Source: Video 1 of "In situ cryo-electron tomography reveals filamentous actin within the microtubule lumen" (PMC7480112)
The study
The authors treat cultured human HAP1 cells with kinesore, a small molecule that targets the motor protein kinesin-1 and remodels the microtubule network, producing membrane-bound, microtubule-based cellular projections. They use these projections to examine microtubules inside cells by cryo-electron microscopy.

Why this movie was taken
It is live light microscopy supporting the description of the projections before the electron microscopy. Cells were labelled with SiR-tubulin (500 nM, 1 h), which reports microtubules (shown in white on black), then treated with kinesore (the stated treatment is 100 µM in Ringer's buffer) and imaged at 37°C. The exact delay between adding kinesore and the first frame is not clear. Single panel; each frame is a single confocal section (63× objective), one every 15 s; the printed clock runs from 0 to 1170 s. Scale bar 10 µm. The white box marks a region the authors analyse in more detail in a figure. No untreated control is shown.

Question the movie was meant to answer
How do microtubules in kinesore-treated cells behave over time, and how do the microtubule-based projections form and change?

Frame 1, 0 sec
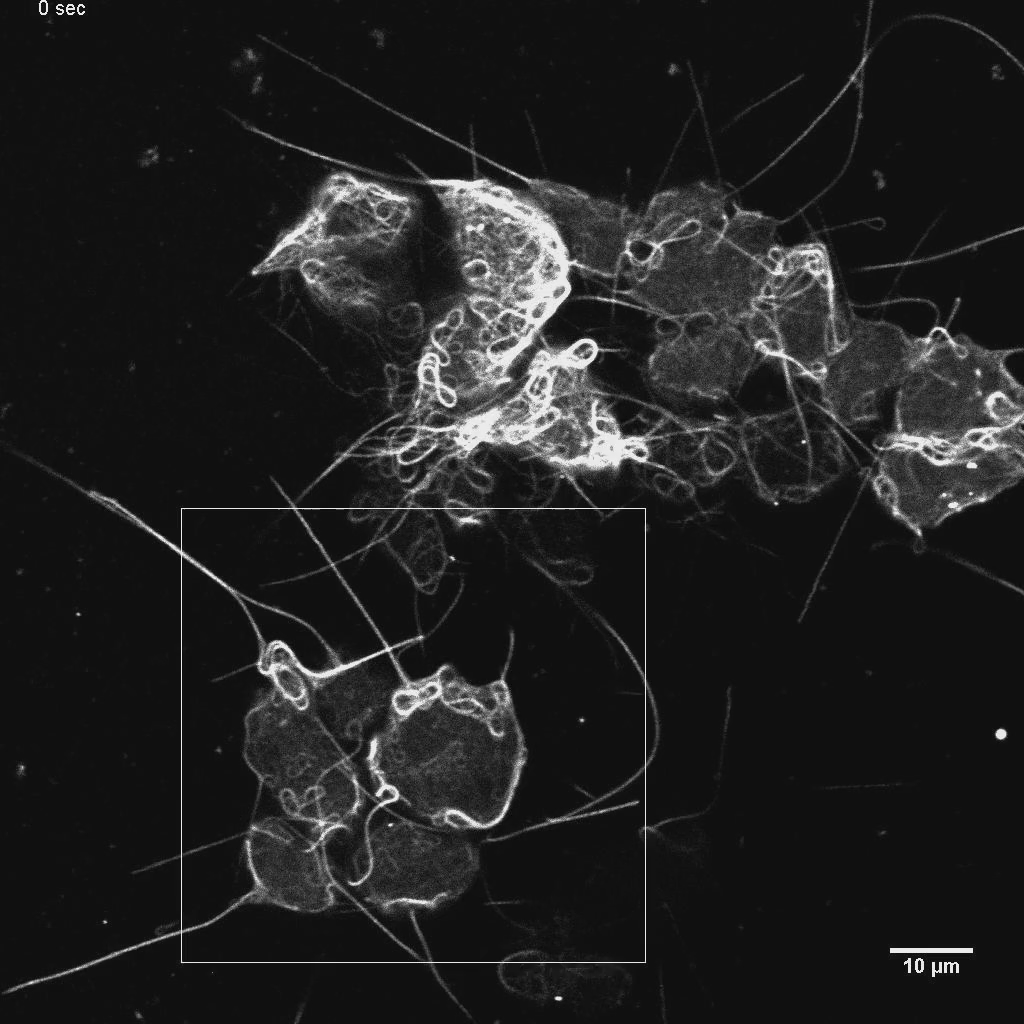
These HAP1 cells have already been heavily remodelled, so the movie joins the kinesore response in progress. Microtubules are stiff, polar tubulin polymers that in most interphase cultured cells radiate from near the nucleus toward the periphery and serve as tracks for kinesin-1, which walks toward their plus ends. Kinesin-1 can also bind a second microtubule through its heavy-chain tail and slide one filament along another. In other work, kinesore blocked cargo-adaptor binding while promoting this filament-organising activity; the movie asks what the resulting network does over time.

Here, few cells keep a radial array. In the boxed group, SiR-tubulin is concentrated in bundles that line the cortex and curl into closed loops a few micrometres across, while the cell centres hold only diffuse signal, probably unpolymerised tubulin or unresolved filaments. Such curling suggests bundles being pushed or lengthened against a confining membrane. Where bundles have escaped that confinement, cells bear thin projections, straight or gently arched, some over 20 µm long. The upper cluster holds a denser mesh of filaments and loops, so cells differ in response, dye loading or height relative to the section. SiR-tubulin is taxane-based and may itself favour stable, bundled microtubules, and the membrane is unlabelled.

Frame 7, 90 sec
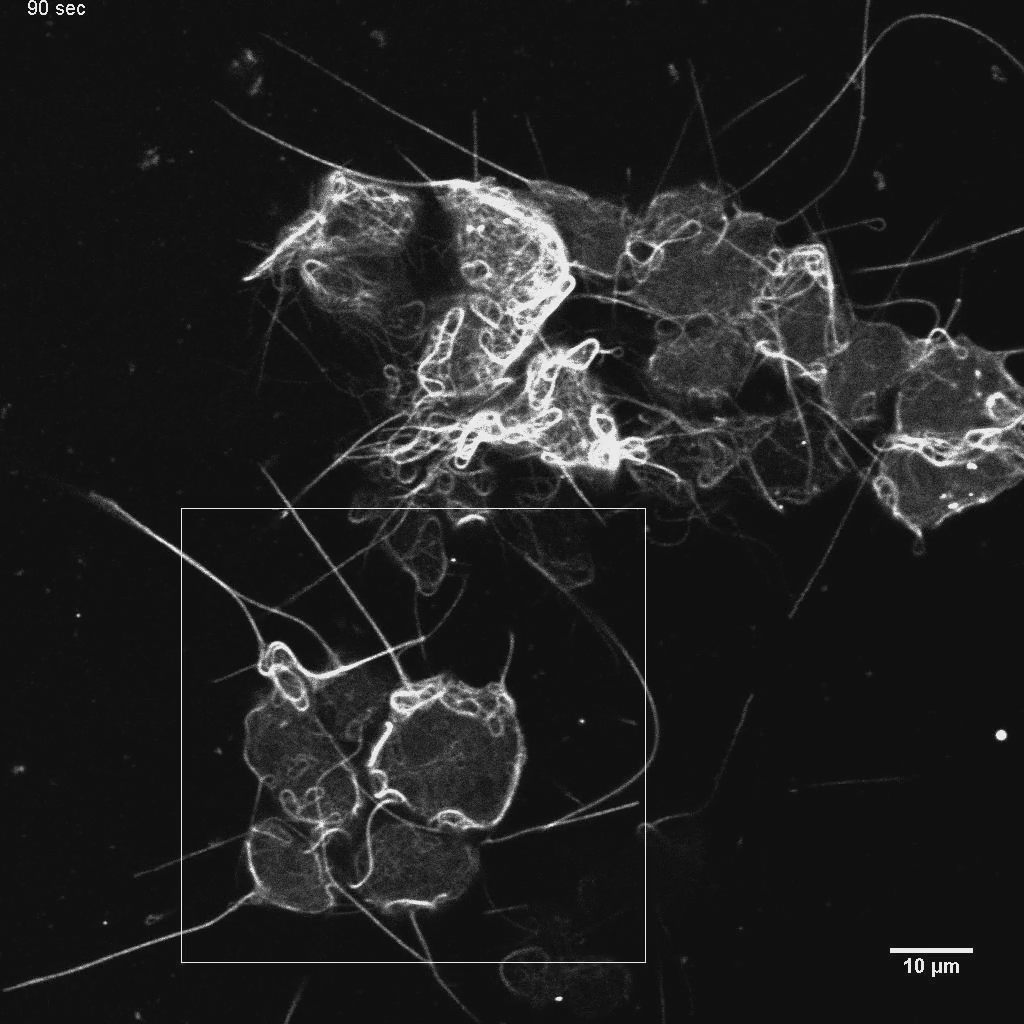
The looped bundles in the upper cluster are being actively rearranged, while most projections hold their length. In one strongly labelled cell, a chain of small, crossed microtubule loops untwists within about 45 s and then persists as a single elongated loop. The cell next to it also reshapes its coils, and loops emerge more distinctly from its dense mesh. Micrometre-scale changes within tens of seconds fit bundles being slid or pushed, probably by kinesore-activated kinesin-1 and opposed by their own stiffness. Elastic release, polymer growth and other motors remain possible, since sliding cannot be read directly from evenly labelled filaments.

In the boxed group, the round cell straightens a curved cortical bundle on its inner side into a short rod, as expected if stored bending is relieved. Its projections stay attached; one tip advances perhaps 1–2 µm, and other projections in the field swing slightly. Movement out of the single section could mimic such small length changes.

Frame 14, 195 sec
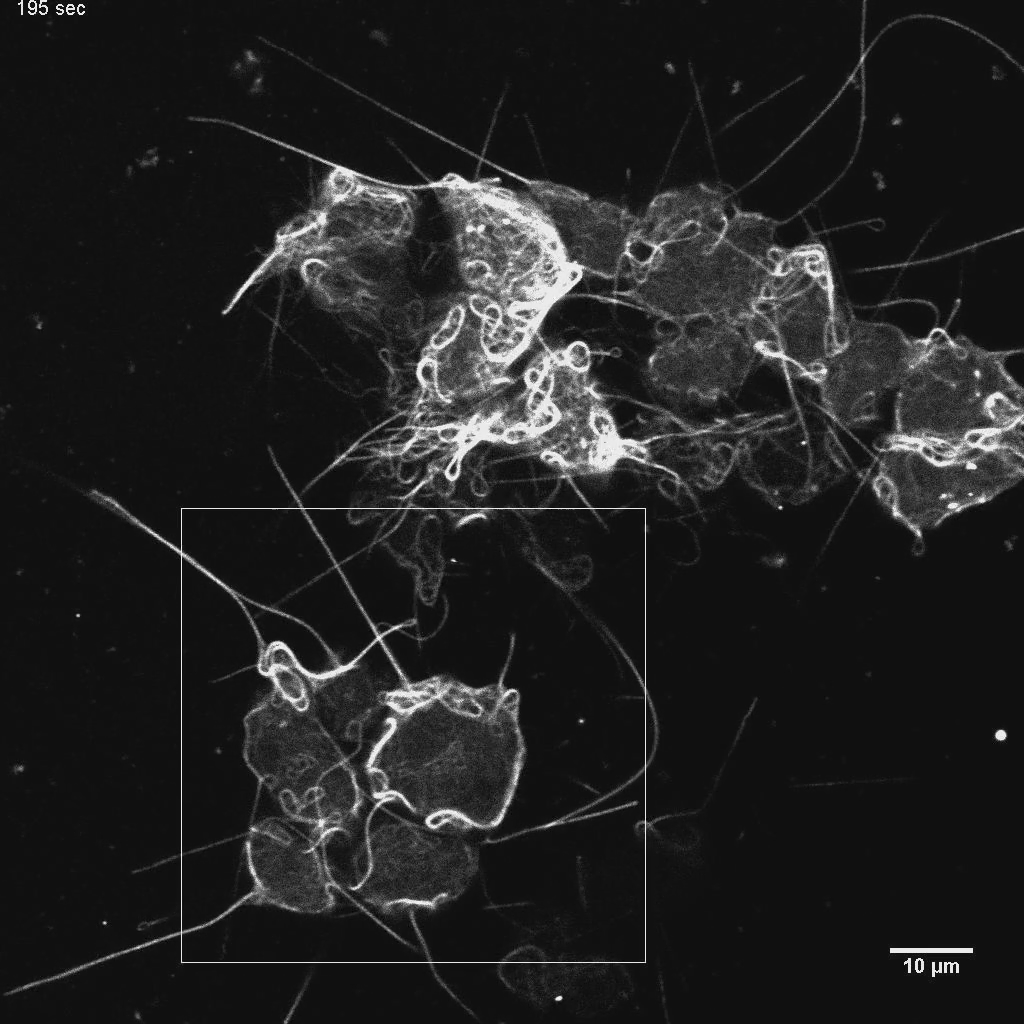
The cells are now pushing some bundles outward while others coil or buckle, so the same network both extends and deforms. At the left edge of the upper cluster, one cell steadily advances a thick projection by about 5 µm, nearly 3 µm/min. Its dense shaft moves outward and loops open at its base, which suggests that a preassembled bundle is being driven out, probably by sliding. Polymer growth could still contribute, as this speed is well within its usual range. The neighbouring long projection also gains several micrometres and swings.

Two elongated loops in the strongly labelled cells fold back into smaller crossed loops, so the earlier untwisting was not a one-way relaxation: something keeps loading these bundles. In the boxed group, a straight bundle bends into an S between about 120 and 150 s, consistent with compressive buckling. The round cell's inner rod bows again, and a hooked bundle gathers along its lower cortex, consistent with renewed confinement by the membrane. Many other projections hardly change, so extension is selective.

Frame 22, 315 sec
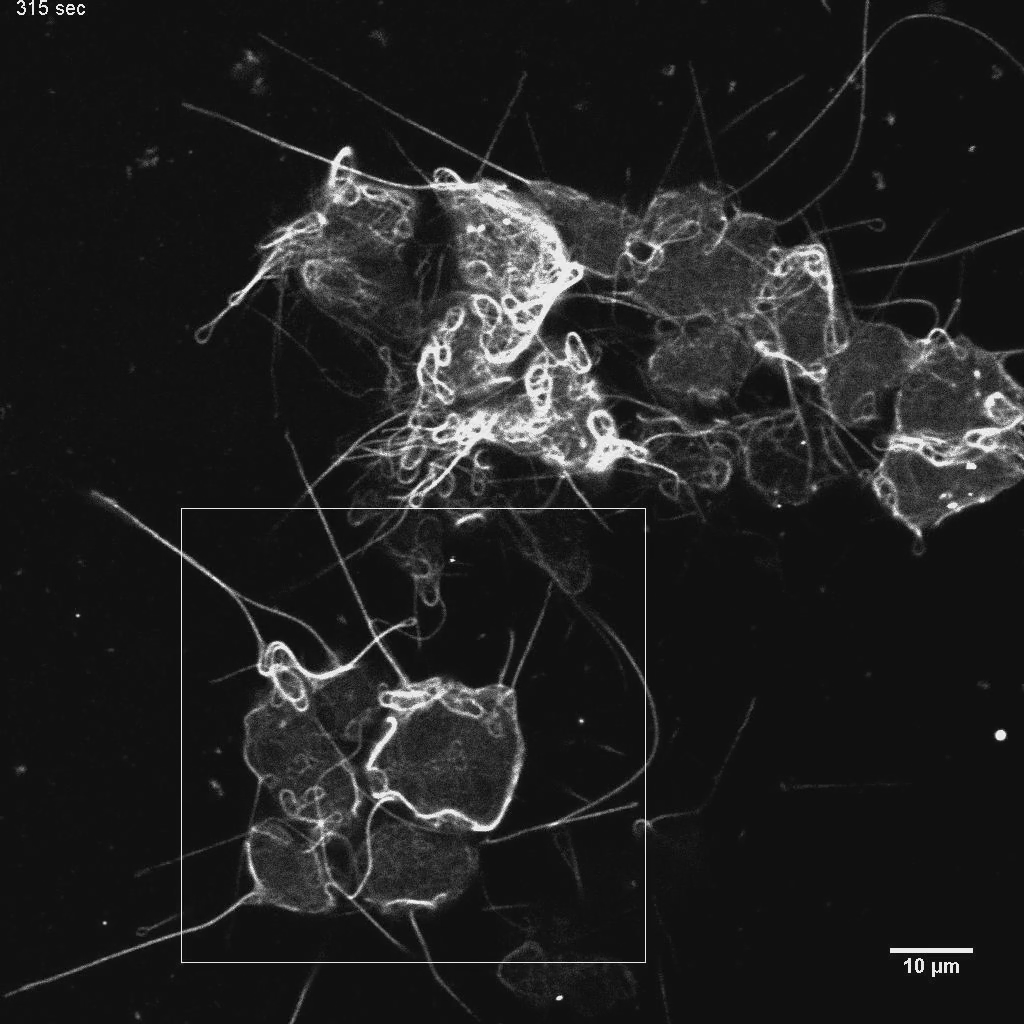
The cells are now driving folded bundles out through their surface, which makes a motor-driven push from inside more likely. In the boxed group, a loop already bulging from the round cell's outer corner at 195 s narrows at its base and leaves the cell as a hairpin, with its closed end visibly leading until about 255 s. It advances at about 9 µm/min between 210 and 270 s, then slows, reaching about 13 µm by 315 s. Such steady lengthening from a visible loop is hard to explain by swinging into the section.

The cell at the left edge of the upper cluster opens its tip into a hairpin by 225 s and gains about another 4 µm. A second hairpin lengthens by a similar amount from the lower mesh, and a small loop breaks out above the left cell. Growth at free plus ends alone would not readily make a folded leading end. In fly neurons, kinesin-1 slides antiparallel microtubules with minus ends leading (PMC4739764), so sliding or release of stored bending fits better, though polymer growth may contribute.

The round cell's hooked bundle unfolds along its lower cortex, relieving the earlier confinement.

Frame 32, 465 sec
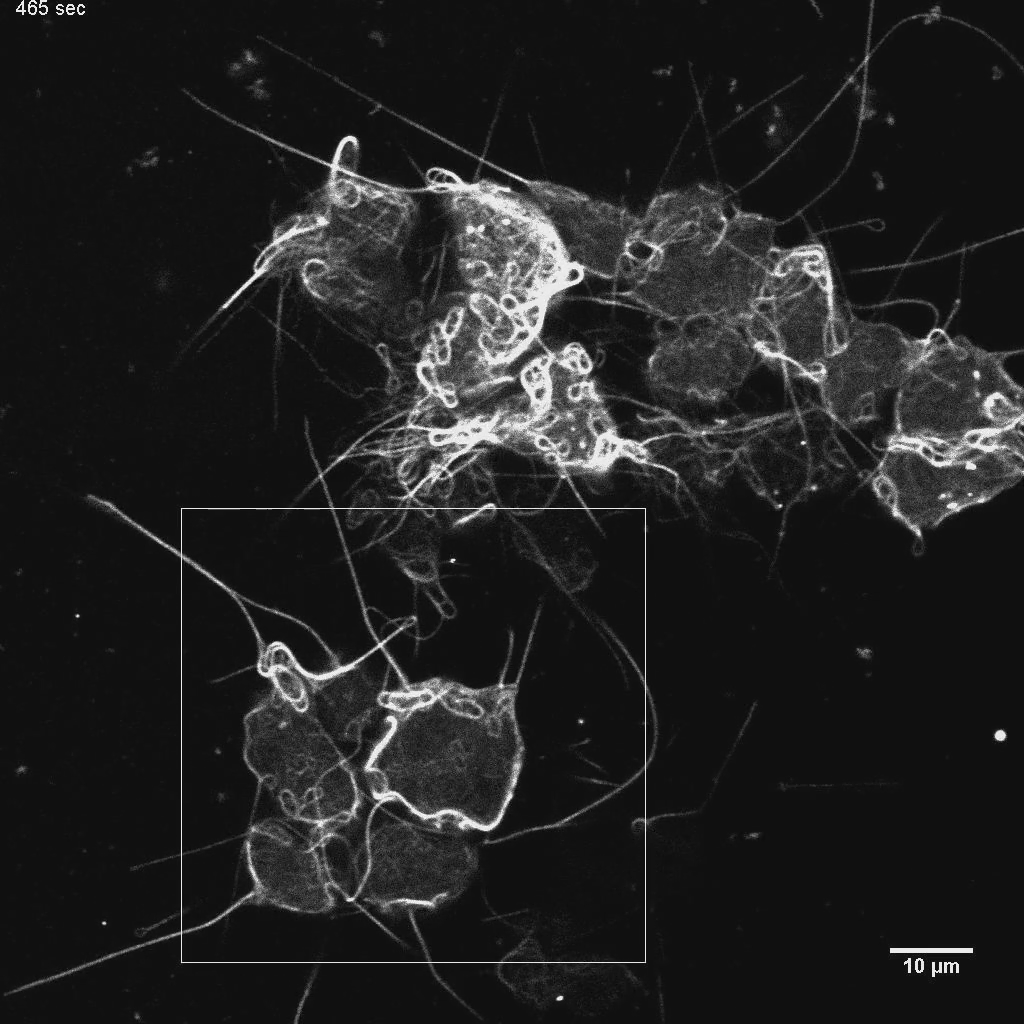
The remodelling now concentrates in a few cells, where new bundles follow earlier ones outward while neighbouring loops fold more tightly. At the left edge of the upper cluster, the cell advances its hairpin by roughly another 6 µm by 435 s. The tip alternates between an open loop and a thin line, so the hairpin is probably turning or twisting as it moves. Behind it, a second small loop travels out along the same shaft at several micrometres per minute by about 330 s. A thick bundle at the base then straightens, arches and enters the shaft, with its front about 6 µm out by 465 s. Bundles therefore probably slide along one another inside one projection, although two twisting strands could also make a travelling loop. Beyond that front the outer shaft is only faint at 465 s, probably because it tilted out of the section. The loop above this cell lengthens 1–2 µm, still folded.

In the lower strongly labelled cell, an elongated loop crumples into smaller loops, again suggesting compression.

In the boxed group, most cortical bundles persist. The round cell's newer projection swings and its tip fades, so it looks up to 3 µm shorter. A straight projection at its lower side vanishes between 435 and 450 s; losing about 10 µm so abruptly suggests swinging out of the section rather than gradual disassembly.

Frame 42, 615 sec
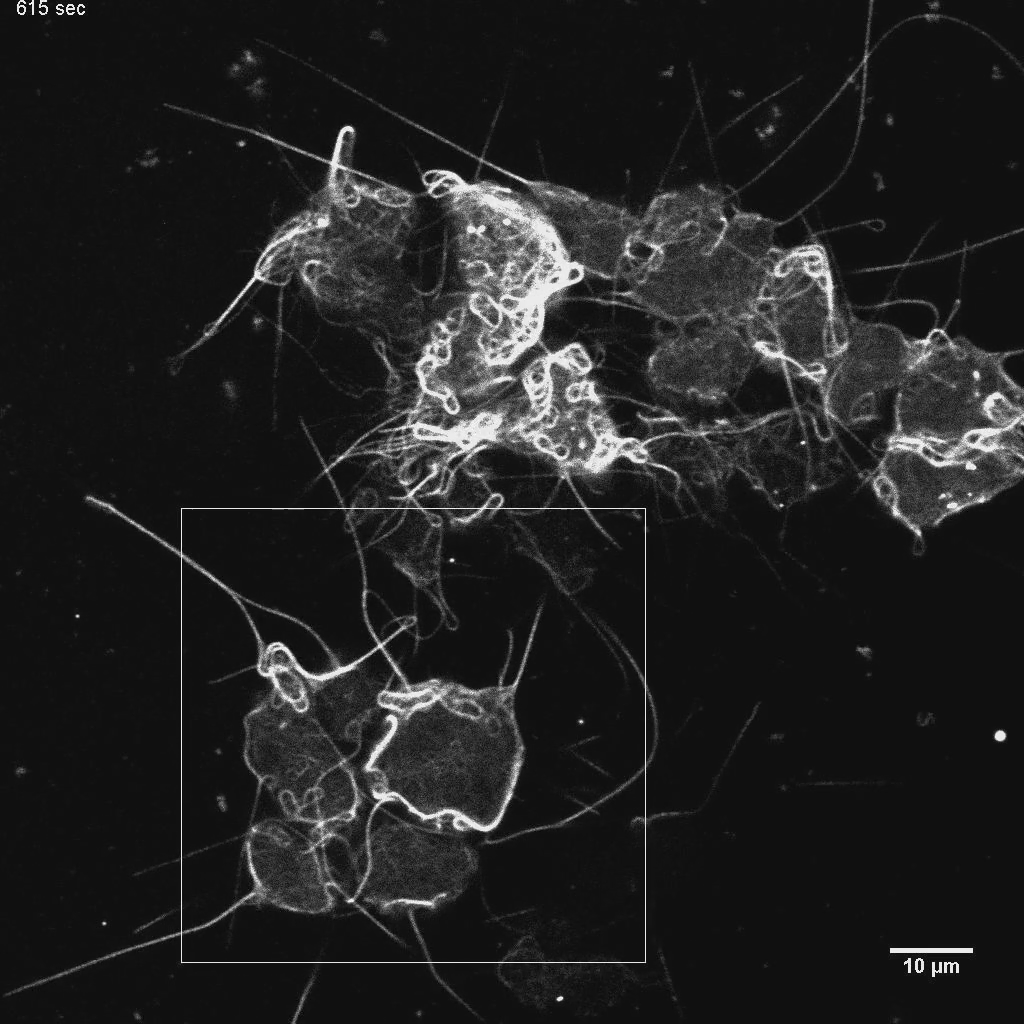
The cells are now feeding further folded bundles into projections that already exist, so shafts thicken without growing longer. In the boxed group, the round cell gathers a loop beneath its newer projection by about 495 s. The loop enters the base at about 525 s and runs outward at roughly 6–8 µm/min, nearing the tip by about 585 s. The shaft then holds about two-thirds more SiR-tubulin signal but reaches no further, as expected if a second bundle slid along the first. Polymer growth would not readily start from this loop.

At the left edge of the upper cluster, the long shaft is visible at full length again by 480 s, so its earlier fading was mostly tilt. Its second bundle creeps outward from about 6 to 9–10 µm by 615 s, while the visible tip draws back by 2–3 µm, either by partial retraction or by renewed tilt. The open loop above narrows and gains about 1 µm, its arms probably being drawn together.

In the strongly labelled cell below, an elongated loop crumples into a chain of smaller coils by about 540 s. A U-shaped bundle also appears between the two upper cells, either emerging or turning into the section.

Most boxed cortical bundles hold, but the free end of the round cell's lower bundle curls into a closed loop about 2 µm across, so it is still being loaded.

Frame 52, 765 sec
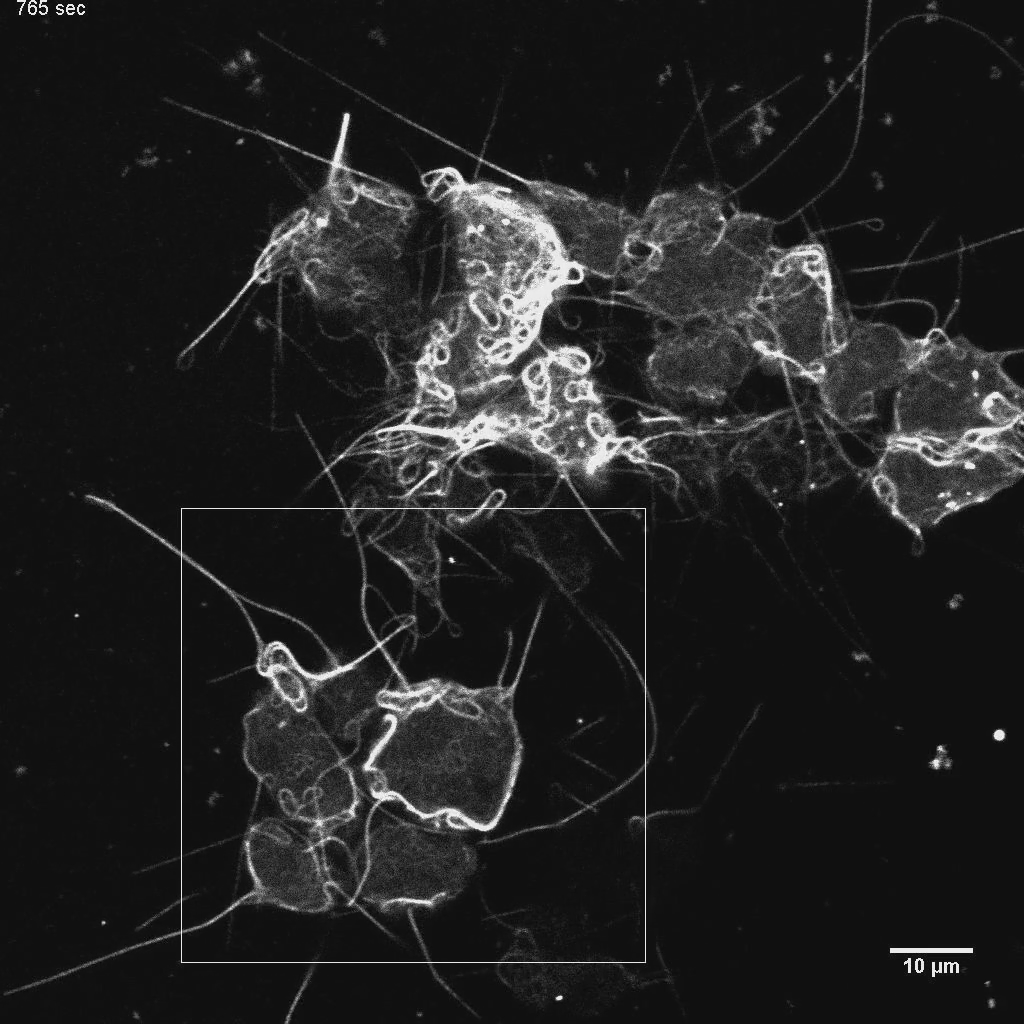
The cells are still driving folded bundles outward, now mainly from the lower mesh of the upper cluster, so the network has not settled. From beneath this mesh, a thin hairpin with a looped tip extends about 11 µm toward the boxed group, at up to about 5–6 µm/min between 675 and 765 s. Above it, a thick folded bundle advances about 5 µm alongside existing projections, closing from an open loop into a gently arched spike. Two outgrowths led by folds, from neighbouring sites, again favour sliding or release of bending over growth from free ends alone.

At the left edge, the second bundle in the long shaft approaches the tip by about 690 s, yet the shaft itself gains no length. The same cell's short upper hairpin narrows into a straight spike and advances nearly 2 µm, its arms probably being drawn together or twisting, though rotation remains possible.

In the strongly labelled cells, one chain of coils compacts into smaller loops. The U-shaped bundle splits into separate lines and fades, which favours movement through the section.

Most boxed bundles hardly change, as expected if stiffness, membrane confinement and motor forces nearly balance. The exception is the loop at the round cell's lower cortex, which lengthens to about 3 µm, so some bundle is still being pushed there.

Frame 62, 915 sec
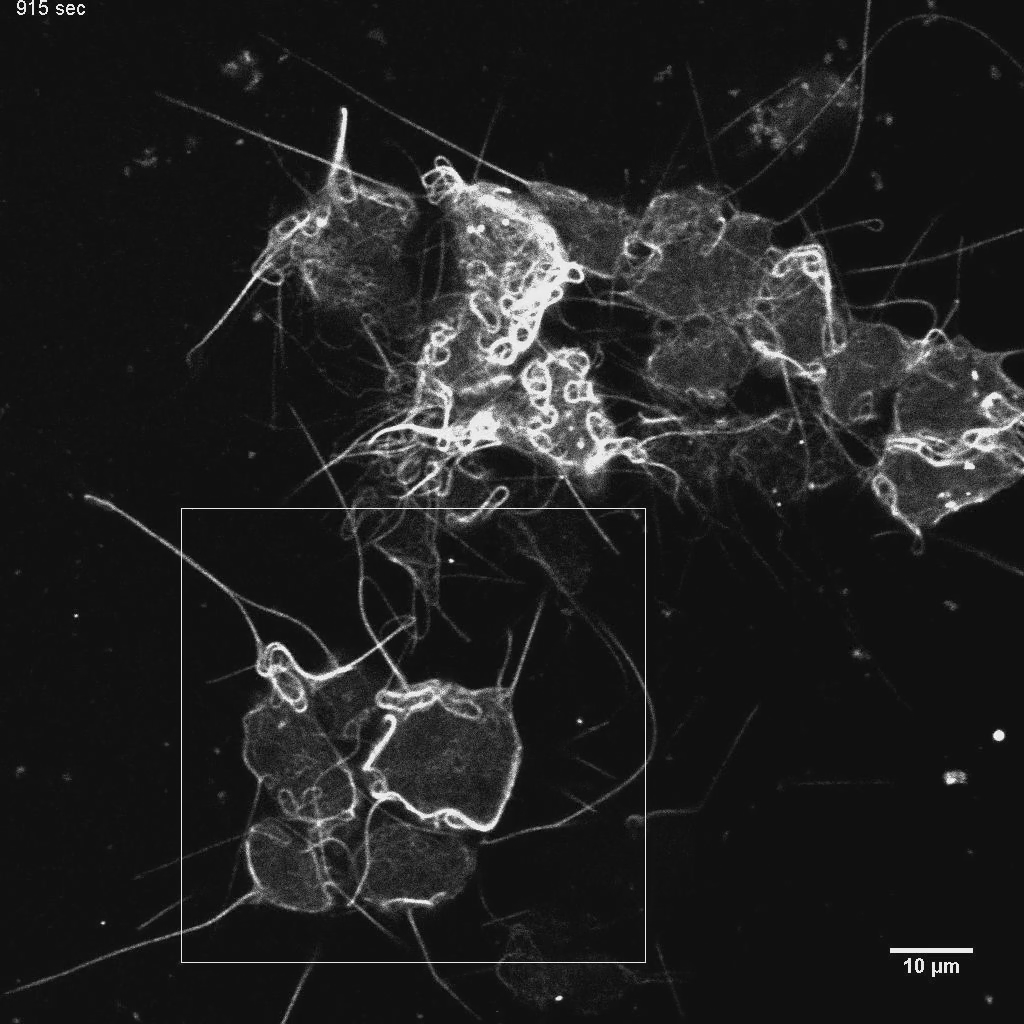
The cells keep reworking stored bundles while most outward growth slows, so forces inside the network persist with little net extension. In the upper strongly labelled cell, the crossed loops at its top sprout a small extra loop by about 840 s, which bulges outward 1–2 µm, as expected if bundle is still being fed into a confined pocket.

Along the left flank of the strongly labelled cells the opposite happens: a coiled loop lengthens into a narrow hairpin by about 840 s, then its arms straighten toward the dense lower mesh. The bundle is probably being pulled or slid into that mesh, relieving its curvature, though tilting could contribute. The two hairpins that left this mesh earlier gain only about 1 µm more and then hold.

The left-edge cell's long shaft gains no length and may shorten slightly, while its upper spike gains well under 1 µm. Small loops become clearer at the shaft's base, so bundle may be collecting there because it can no longer move outward, or because some has slipped back.

In the box, the loop at the round cell's lower cortex stops lengthening by about 825 s, and the other bundles stay nearly fixed. Stiffness, membrane resistance and motor force are probably close to balance there.

